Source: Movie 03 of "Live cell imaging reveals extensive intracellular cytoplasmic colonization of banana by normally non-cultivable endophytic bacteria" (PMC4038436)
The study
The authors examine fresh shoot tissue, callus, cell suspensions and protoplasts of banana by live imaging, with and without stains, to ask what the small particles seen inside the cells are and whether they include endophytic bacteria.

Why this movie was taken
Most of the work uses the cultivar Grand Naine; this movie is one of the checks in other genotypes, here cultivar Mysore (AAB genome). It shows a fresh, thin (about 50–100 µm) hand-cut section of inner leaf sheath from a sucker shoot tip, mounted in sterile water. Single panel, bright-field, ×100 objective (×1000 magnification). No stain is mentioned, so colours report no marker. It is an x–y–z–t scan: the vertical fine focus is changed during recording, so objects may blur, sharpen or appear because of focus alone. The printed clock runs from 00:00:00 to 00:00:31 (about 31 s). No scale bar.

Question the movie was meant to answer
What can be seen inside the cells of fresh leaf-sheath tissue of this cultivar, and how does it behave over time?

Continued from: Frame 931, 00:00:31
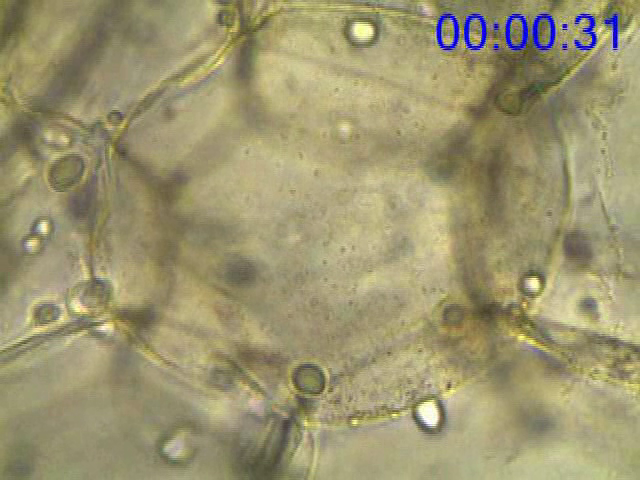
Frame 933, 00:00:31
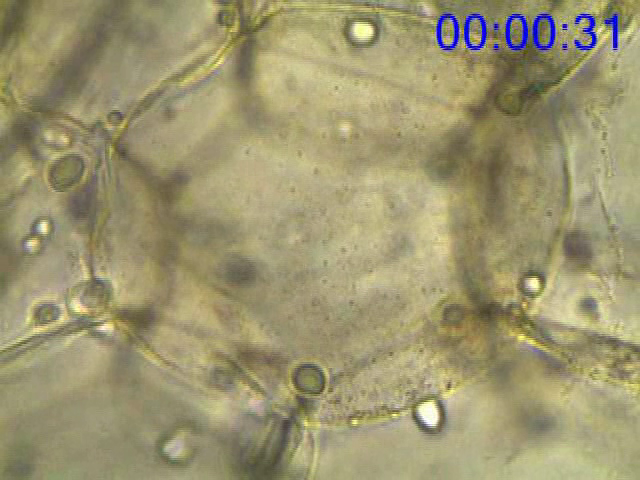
The cell does not visibly change in this last fraction of a second: its large refractile bodies, the granule row on the lower wall and the dark mid-cell body all keep their places, with focus essentially constant.

Many of the fine dots across the mid-cell face can now be matched one to one, and each stays within about its own width of where it was. They are therefore persistent particles rather than camera noise, and none makes a fast dash here. The rearrangement over the preceding four seconds probably built up from small displacements, as in Brownian jitter, with slow local transport still possible.

The interval is too short to tell held particles from freely jittering ones, or to exclude occasional swimming. With no directed runs or bulk streaming, the movie closes with the particles' identity, organelle or bacterium, still unresolved.

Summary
This banana leaf-sheath parenchyma cell appears to have a thin, particle-rich cytoplasm lining walls that taper on both sides of its widest plane, around a fluid middle that is probably a vacuole or the inside of a cell opened by cutting. Focus drives most visible changes. From 00:01 to about 00:10 focus probably moves away from the objective, then returns: granules occupy a narrow band inside the right wall, and a faint oval with a central dot, probably a nucleus with its nucleolus, appears at about 00:07 and again at 00:12. At about 00:15 focus crosses the opening plane and continues toward the objective until about 00:20, revealing inward-sloping walls lined with granules and more inclusions near the cell corners; the return reverses these changes. Large refractile bodies, probably starch grains or starch-filled plastids, hold their places throughout, so bulk streaming is not visible. Whenever focus rests (00:00–00:01, near 00:25 and from just before 00:27 to 00:31), dots in mid-cell wander about their own width in a second without a shared direction, while granules on the lower wall and slope and particles in the right-hand neighbour stay put. This fits Brownian motion in a fluid.

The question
The movie answers this partly. It shows clearly that the cells contain many tiny particles, along the walls (00:12, 00:16, 00:22) and across mid-cell (00:00, 00:31), together with larger refractile bodies that do not move. It also shows that the mid-cell particles move and the wall-lining ones do not: with focus fixed, the mobile dots spread in proportion to time while the held ones stay confined, and when focus returns to the opening plane at 00:15 the held pattern recurs but the mid-cell pattern does not. No sustained swimming or directed run can be followed, though brief or weak ones could be missed, and focus changes hide motion in much of the recording. Without a DNA, membrane or viability stain, the movie cannot tell bacteria from mitochondria, vesicles or other organelles, or show that the cell is alive.

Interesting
1. The large inclusions stay fixed while mid-cell particles move. Streaming may have stopped after cutting, or the cytoplasm may be quiet, anchored or dead. A later survey of many plants, partly by the same group, found that seeing particles move seemed to need cell disruption, and suggested that cutting breaks the cytoskeleton [PMC8967353]. I am confident that bulk streaming is not visible, but not of the cause. Fixed-focus recording with a viability dye, repeated during recovery and after actin disruption, would test this.

2. The inclusions probably comprise two kinds. Smooth bodies brighten and dim with focus; textured ones beside the left wall and in the right-hand neighbour (about 00:19–00:21) keep a mottled interior when sharp. They could be plastids with inclusions or compact nuclei. I am moderately sure of the difference, not of the identities. Iodine, polarised light, a lipid dye and a DNA stain would separate these.

3. Held and free particles coexist in one cell. The lower-wall row, the lower slope and the granular patch seen near 00:20 keep their patterns, while mid-cell dots wander. This could reflect adhesion or tethering in peripheral cytoplasm against free diffusion in sap or in an opened cell. My confidence in the difference is high, in its cause low. Fast single-plane tracking, with tonoplast and DNA stains, would compare mobility by compartment.

